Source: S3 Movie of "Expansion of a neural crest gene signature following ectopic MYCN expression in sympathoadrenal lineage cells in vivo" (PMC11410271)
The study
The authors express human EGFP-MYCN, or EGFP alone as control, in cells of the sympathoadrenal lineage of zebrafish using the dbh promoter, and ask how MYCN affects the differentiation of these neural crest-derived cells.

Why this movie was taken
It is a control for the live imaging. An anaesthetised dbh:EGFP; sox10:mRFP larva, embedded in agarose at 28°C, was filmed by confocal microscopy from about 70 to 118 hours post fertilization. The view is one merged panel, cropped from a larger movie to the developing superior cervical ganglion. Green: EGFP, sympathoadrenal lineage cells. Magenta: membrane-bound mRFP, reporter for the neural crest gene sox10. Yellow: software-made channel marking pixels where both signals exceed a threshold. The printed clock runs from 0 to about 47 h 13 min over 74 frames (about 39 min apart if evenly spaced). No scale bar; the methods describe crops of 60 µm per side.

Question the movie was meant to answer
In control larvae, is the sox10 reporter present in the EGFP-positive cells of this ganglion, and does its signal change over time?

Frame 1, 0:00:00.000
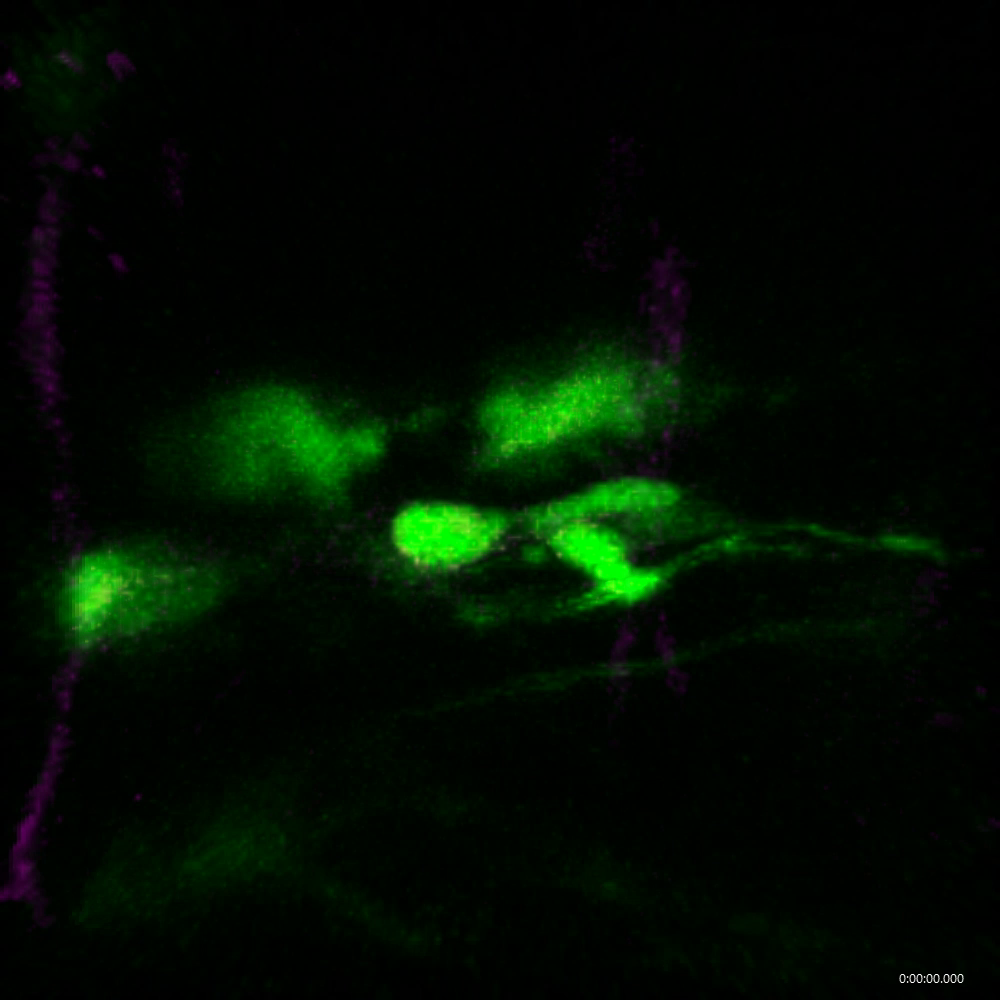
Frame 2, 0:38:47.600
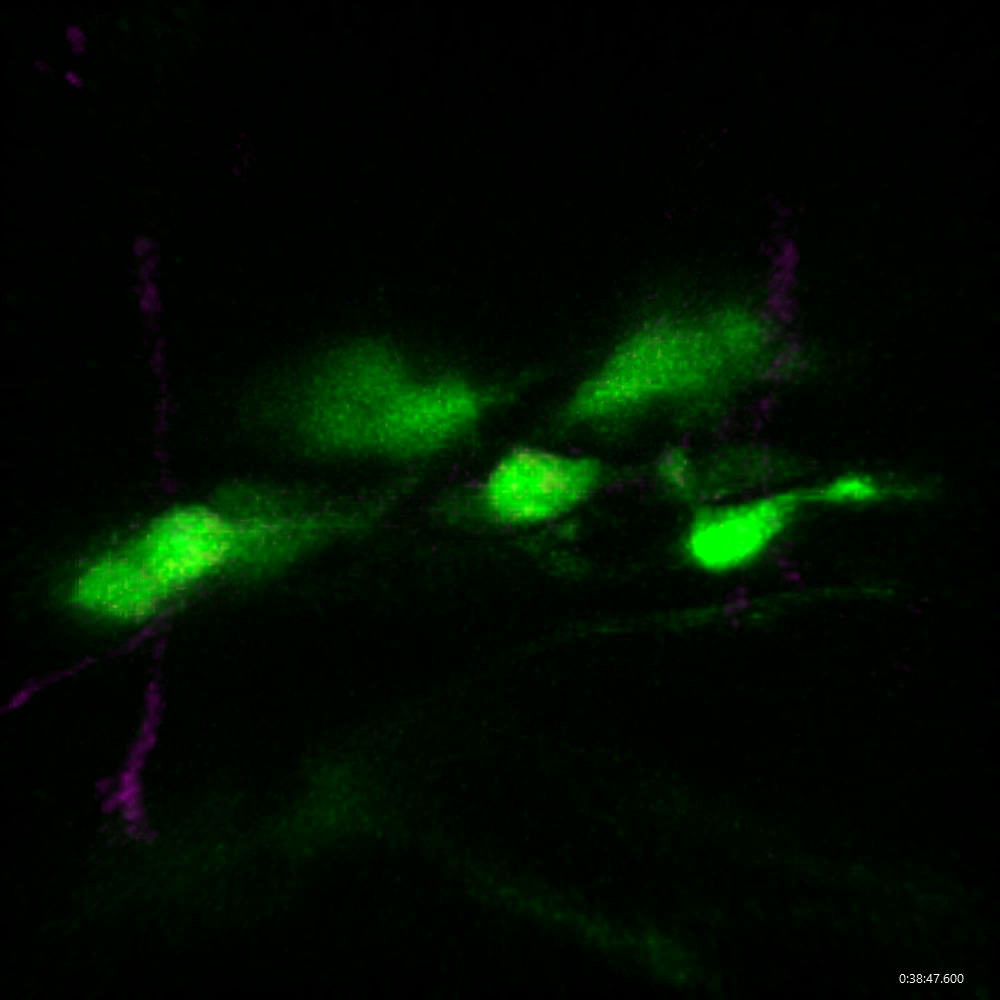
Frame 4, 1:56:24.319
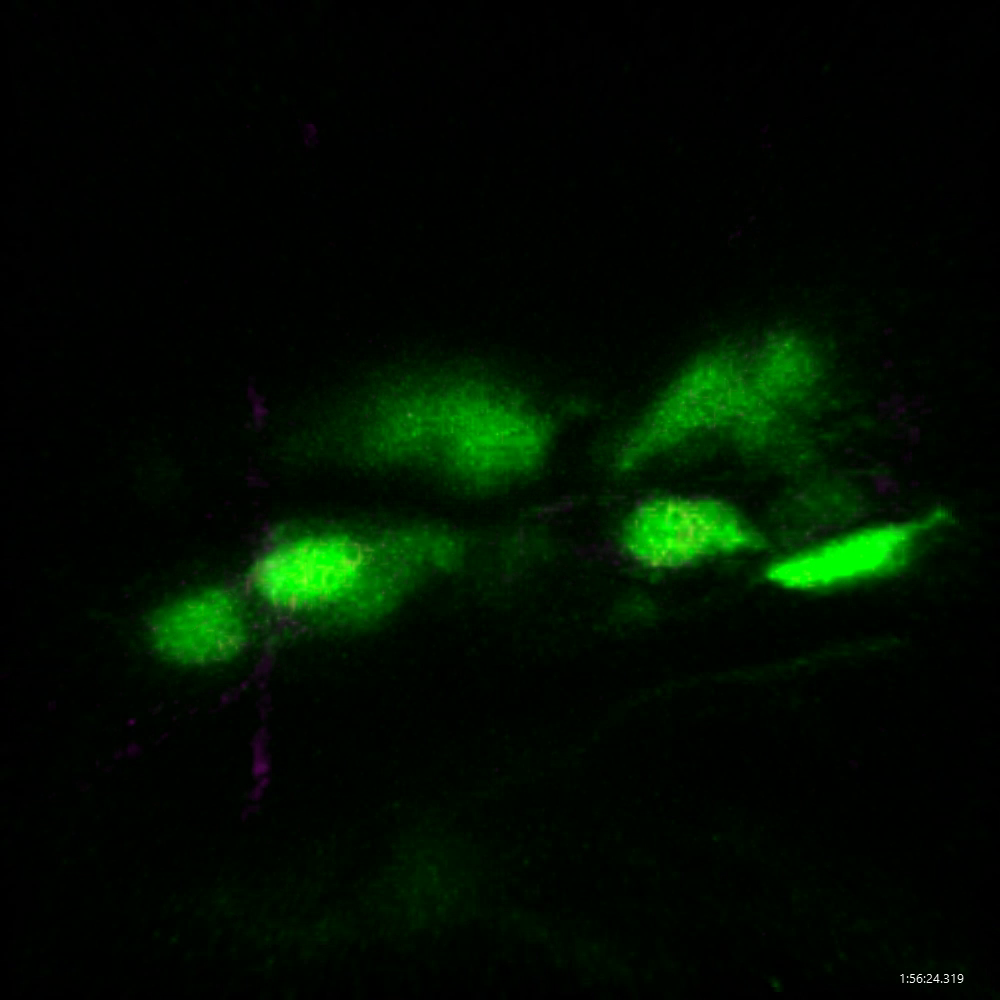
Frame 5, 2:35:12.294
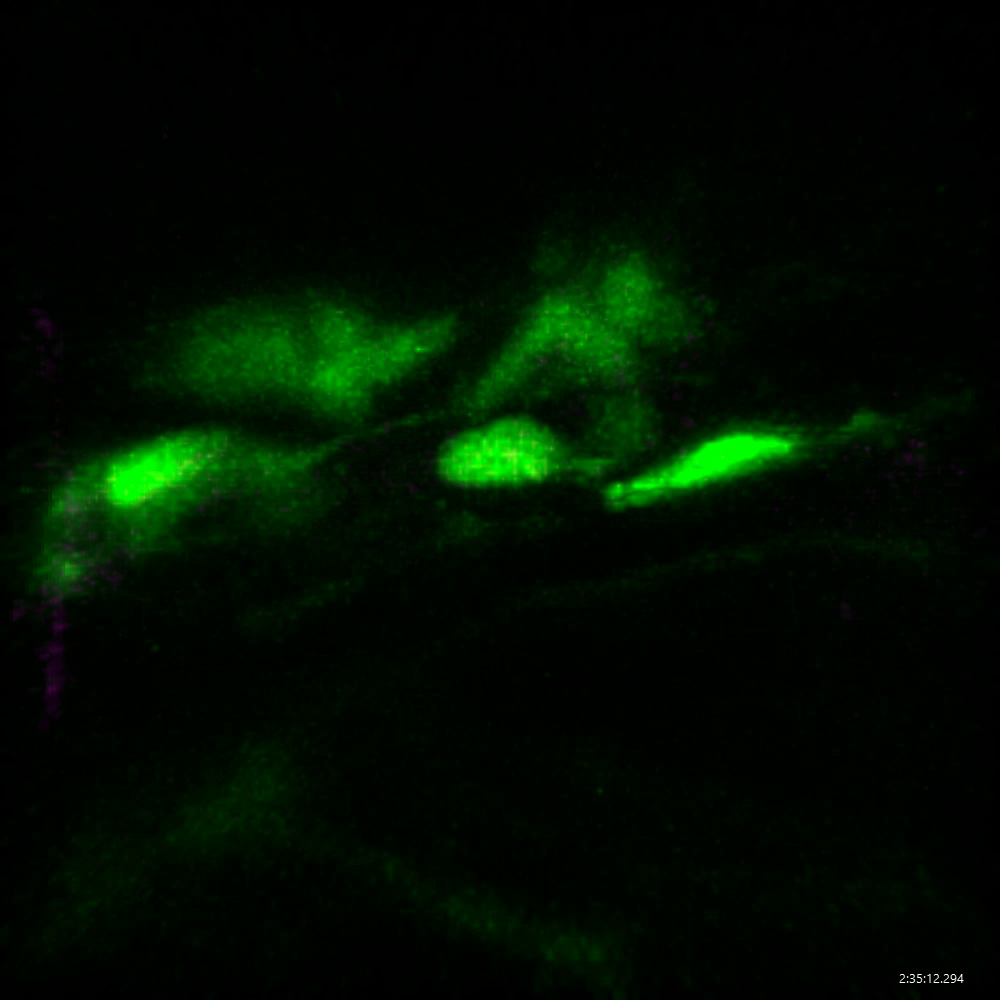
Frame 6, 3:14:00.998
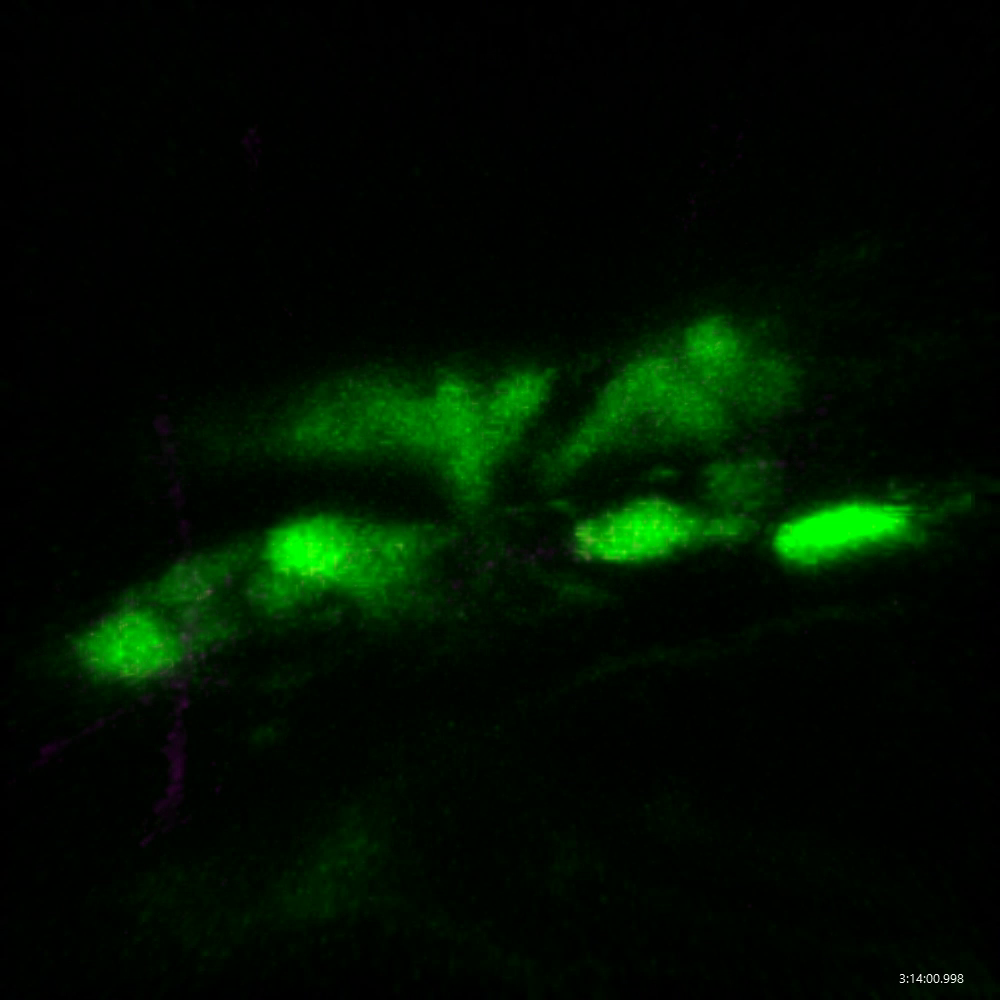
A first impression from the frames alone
The sox10 reporter signal lasts well into the dbh-positive stage and is lost cell by cell, not all together. Seen: at about 70 hpf overlap is clear in the round soma and strand-side cell but almost absent from the strongest neuron. From about 16:49 it concentrates in the upper central cell, drops after 29:06, and is gone by about 36:13 while EGFP remains. Equally bright neighbours lack it. Established: dbh is already on by this age, and Sox10 normally falls during neuronal differentiation. Inference: cells of one small ganglion may switch off sox10 at different times, or differ in inherited stable mRFP. A normal tail of co-expression would be the baseline for judging any MYCN effect.

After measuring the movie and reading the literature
Patchy, fading crest reporter in young sympathetic neurons
In one normal zebrafish larva, some but not all young sympathetic neurons still carry a red neural crest reporter at three days, but the apparent switching-off of the red cell by cell over the next day and a half was not followed in any single cell and cannot be separated from dimming and a display setting that turns weak red to black.

Sympathetic neurons arise from neural crest cells that express sox10 and lose it as they differentiate. The first reader saw, in a control larva, that the sox10 reporter overlaps with dbh-driven EGFP unevenly and vanishes from one cell after another. The second half is untested: I followed no cell from positive to negative, and only one control larva exists.

The unevenness is real. It shows in the separate mRFP movie. By coloc on at least 1% of pixels, 4 of 6 EGFP regions are positive at frame 1, 3 of 12 at frame 8, 6 of 9 at frame 24, 2 of 11 at frame 37, and 1 of at least 8 at frame 43. Overlap is mosaic in 9 of 9 frames measured but does not decline steadily. One very bright cell has almost no mRFP (0.08 at frame 8) beside a dimmer one with 4.5, which argues against bleed-through. Yet mRFP and EGFP correlate across regions (r 0.38-0.76), and the last positive region is the brightest.

The timing is weak. Very bright mRFP-positive, EGFP-negative cells cross the ganglion at frames 19-22. Yellow is weighted by EGFP, saturated in the central cluster. The control mRFP crop is clipped to black (median 0), while the MYCN crop keeps background of 13-29. In the wide-field movie, weak mRFP and fibres remain around the ganglion at frames 57 and 74 where the crop shows nothing (depth range differs). Nerve branches lose about 70% of their mRFP between frames 21 and 57. Two measurements go against a simple common fade: those branches brighten from 49 to 77 over frames 1-17 while mRFP in the cells falls fivefold, and a nerve in the crop is visible at frames 43-48 when most EGFP cells are dark. So some loss may be specific to the cells; its cause (decay of inherited protein, depth, movement, transcription) is untested.

The source paper holds the core biology: sox10 transcript in a median of about 20% of control EGFP cells at 3 dpf and zero at 4 and 5 dpf, with some larvae positive, and this same larva with patchy coloc at 70 hpf and a trace at 90 hpf, although the text says none at 90 hpf. Mouse ganglia show Sox10/Phox2b co-expression followed by Sox10 loss in most cells.

Verdict: mosaic reporter overlap confirmed in one larva; cell-by-cell shutdown not established. The useful caution is that the control and MYCN crops have different black levels. Decisive test: unclipped mRFP in tracked 3D cells of several controls, with a destabilised reporter.

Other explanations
(a) Display floor plus dimming sets the order of disappearance, about 60%. For: control crop S5 is clipped (median 0 in every frame tested; 99th percentile 28 at frame 1, 0 by frame 57) while MYCN crop S8 keeps background (median 29 to 13). In wide-field S2 the EGFP area still shows mRFP median 11 and 10 (outside 7 and 6) at frames 57 and 74, where the crop gives 0.02 and 0.00; depth range differs, and the lateral line lies across the ganglion, so support only. Nerve branches in S2 fall 72.7 (fr 21) to 22.7 (fr 57); lateral line 117 to 84. Against: in S2 the nerve signal first RISES, 49 (fr 1) to 77 (fr 17), while the mRFP in EGFP cells in S5 falls 7.2 to 1.4, so general fading as seen in these nerves does not explain the early fall (drift and depth might); and at frames 43-48 a nerve in the crop is again above the floor while most EGFP cells are not. It cannot explain differences inside frame 1.
(b) Unresolved mRFP+ glia or progenitors beside the cells (20x/0.70 NA), about 40% as part cause. For: red strand between cells, frames 8-21; mobile mRFP cells at 19-22. Against: round soma filled at frame 1 (72% of pixels above 5).
(c) EGFP bleed-through: about 10%. Against: rests on 1 bright cell with near-zero mRFP. Late EGFP without mRFP is unsaturated, so it is a weak test; the longest-lasting cell at frame 43 is also the brightest, so bleed-through is not fully excluded there.
(d) Per-cell timed sox10 shutdown: about 15%; a stable reporter cannot date transcription.

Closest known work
Nearest: PMC11410271 (opened; source): same larva in Fig 3, and sox10 mRNA in some control dbh:EGFP+ cells declining over 3-5 dpf. Left as new: only the region-level description of which cells keep mRFP in one larva; no tracked loss. PMC6477091 (opened, passages): mouse Sox10+/Phox2b- crest becomes co-expressing progenitors, then mostly Sox10-/Phox2b+, Sox10 being 'rapidly lost during neuronal differentiation' and kept in a minority that become glia; fixed tissue, different marker. PMC3675015 (opened, passages): zebrafish SCG, dbh/th from about 48 hpf with increasing numbers of positive cells from 72 hpf; no sox10 reporter. PMC7886338 (opened, passages): cells sorted by sox10:GFP at 68-70 hpf include th/dbh+ sympathetic neurons; no time course. PMC2989948 and PMC7299536 seen only as search abstracts.

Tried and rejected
Coloc as a mere copy of EGFP: rejected, S5 shows the same uneven cells, though coloc brightness is EGFP-weighted. Bleed-through as the whole cause: unlikely on the strength of 1 cell; not excluded for the saturated central cell. Loss of all mRFP by laser or detector failure: rejected, cord and lateral line remain bright in S2. 'Simple common fade': weakened by the early rise of nerve signal. Not done: cell tracks, half-lives, depth correction, coloc null by shifted masks, and a control-versus-MYCN comparison (black levels differ). Registration scale was fitted at frame 1 only (EGFP correlation 0.91; 0.78-0.90 later).

